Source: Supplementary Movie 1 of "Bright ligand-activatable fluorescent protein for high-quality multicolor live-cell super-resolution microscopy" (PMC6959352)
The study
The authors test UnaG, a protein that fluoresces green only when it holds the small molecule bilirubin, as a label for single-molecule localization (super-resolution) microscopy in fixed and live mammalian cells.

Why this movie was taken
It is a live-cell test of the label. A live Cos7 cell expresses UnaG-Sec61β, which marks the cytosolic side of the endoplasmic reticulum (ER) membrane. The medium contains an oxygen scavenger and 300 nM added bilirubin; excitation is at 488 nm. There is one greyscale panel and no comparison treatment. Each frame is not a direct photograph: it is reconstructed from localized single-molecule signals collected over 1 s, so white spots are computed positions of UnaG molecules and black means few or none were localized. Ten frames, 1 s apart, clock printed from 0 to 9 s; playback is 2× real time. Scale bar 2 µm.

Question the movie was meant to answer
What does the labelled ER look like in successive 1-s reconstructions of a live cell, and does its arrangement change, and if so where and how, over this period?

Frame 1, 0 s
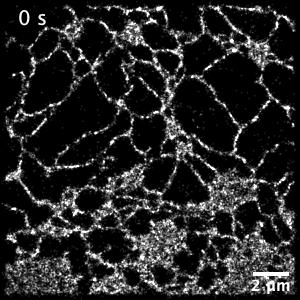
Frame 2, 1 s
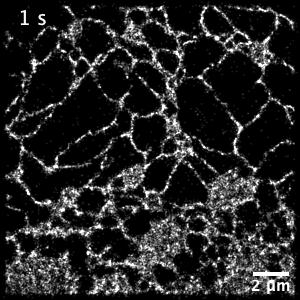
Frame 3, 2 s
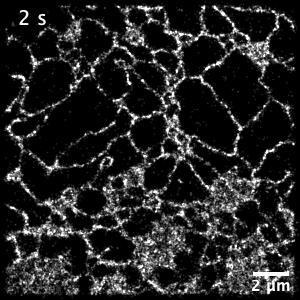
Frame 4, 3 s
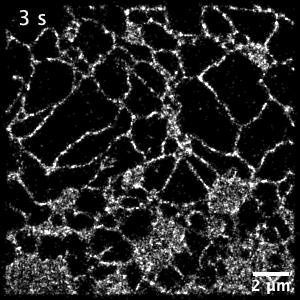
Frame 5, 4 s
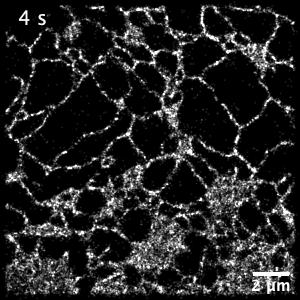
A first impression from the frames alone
One small ER gap expands steadily to about three times its area and displaces a neighbour that began larger. In the frames the gap grows almost without reversal (notes: about 1.0, 1.3, 1.4, 1.8, 1.9, 2.2, 2.5, 2.9, ~2.9, 3.1 µm²), stays rounded, and its shared wall moves about 0.7 µm. Most polygons hold while link flicker elsewhere reverses within a second. Area-equivalent diameter rises from about 1.1 to 2.0 µm, and most of that matches displacement of the one wall. In a tension-driven COS7 ER model (PMC11494354) larger polygons tend to grow and smaller ones shrink, so an initially smaller polygon winning is unexpected. Inference: an unlabelled organelle entering or rising into the plane could push, a motor or growing microtubule could pull the wall, or a pressure or tension difference at the patch edge could drive it.

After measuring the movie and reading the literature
One ER gap triples as its neighbour shrinks
In nine seconds one empty space in one cell's ER network steadily tripled in area, because only its left and lower walls moved outward, while the larger space beside it shrank to about a third; what moved the walls is not visible.

What cannot be tested comes first. There is one cell, one movie and no marker for organelles or microtubules, so the cause of this event is open, and it is 1 gap of 24 tracked.

The event is real. In the endoplasmic reticulum of this live Cos7 cell, a space left of the central dense patch grows from 1.1 to 3.5 µm² in nine seconds, almost linearly, while the larger space to its lower left falls from 2.6 to 0.8 µm², mostly after the fifth second. At five further segmentation settings the first is always the fastest grower and the second the fastest shrinker, well outside the spread of the rest. Drift is below a pixel and matching spot counts keeps both trends; a harsher bootstrap keeps the growth but leaves the neighbour's decline uncertain. Some segmentation settings show brief reversals.

The space does not inflate evenly. Its right edges stay still; its left and lower edges move out at about 0.06-0.11 µm/s. Almost all the area it gained had been labelled ER, and most of what the neighbour lost became labelled ER. So a strip of ER, the shared wall with the corner of the dense patch, moved about 0.6 µm to the lower left.

Why is a matter of inference. A published model of the COS7 network gives average rates far below this one (my calculation). But the other 22 spaces in this cell also change faster than that average, up to 0.11 µm²/s, and their initial size does not clearly predict growth. The comparison therefore does not prove an active pull, and a small space beating a larger one is no great surprise. A local pull or patch-edge retraction is my first choice at about even odds; an extreme case of ordinary tension-driven rearrangement is next. A pushing organelle is less likely because the growth is one-sided, though the background-spot test is weak. Lying beside a dense patch is not sufficient: 14 other such spaces changed little.

The source paper reports only dynamic remodeling. It shows this space in stills and follows another region over time. The peer-review file shows the same structures without the HAWK processing, and that an earlier version had mislabelled 10-s snapshots as 1 s, so rates rest on the corrected clock.

Growing and shrinking ER polygons in this cell type are already published (PMC11494354). What remains is one well-measured, unusually fast example.

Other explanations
1. Ordinary tension relaxation of junctions and patch edge, an extreme of normal variation (0.33). For: wall speeds are only 2-4 times the published mobility; linear and saturating fits equal (RSS 0.090 vs 0.089); individual polygons may break the size rule in the published simulations; in this cell initial area does not clearly predict rate among the other gaps (rho -0.08 to 0.39, p 0.07-0.94), so a small gap beating a larger one is not surprising. Against: far outside this cell's spread.
2. Unlabelled organelle inside the gap pushing (0.12). For: roundness, about 2 µm final diameter. Against: right edge still; background spots in a fixed disc are 31 in A against 9-38 elsewhere, no exclusion, but a weak test. Movement leftward within the gap is not excluded.
3. Localization loss, drift or reconstruction artefact (0.03). Against: checks. The peer-review comparison shows this gap and B's spike in reconstructions without HAWK too, but for single windows, so the growth itself is not independently reconstructed.
4. Focus or tilt change (0.02): the other gaps average only about +0.01 to 0.02 µm²/s.
Illumination-induced contraction under 300 W/cm²: untestable; could underlie 1 or the main explanation.

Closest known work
Nearest: PMC11494354 (opened in part) tracks growing and shrinking ER polygons in live COS7 cells (Fig. 4D-G), notes individual exceptions in simulations, and says sheets may alter local tension. Same: cell type, time scale, phenomenon. Left as new: only this one event's rate and its one-sided advance into a dense-patch corner.
PMC8355327 (opened in part): active, hinged tubule motion in Vero and MRC5 cells, ascribed to motors or organelle contacts; no gap areas.
PMC6314542 (opened in part): dynamic nanoholes in COS-7 ER sheets, far smaller.
PMC5705721, PMC7090928: abstracts only. PMC7744115 not available, so published lysosome-driven ER remodelling was not checked directly.

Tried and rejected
First thinning test leaked through broken walls, replaced in a check. Dense optical flow gave spurious motion in speckled patches and is not used. Background-spot test of organelle exclusion: no difference. Constant speed versus relaxation: undecided. Size rule within this movie: no clear relation, which weakens the reader's reason for surprise. Patch-edge position as the general cause: came out against. Supplementary Fig. 17a for persistence: uninformative. The reader's view that most growth matches one wall moving into the neighbour: revised, the patch corner also retreats.

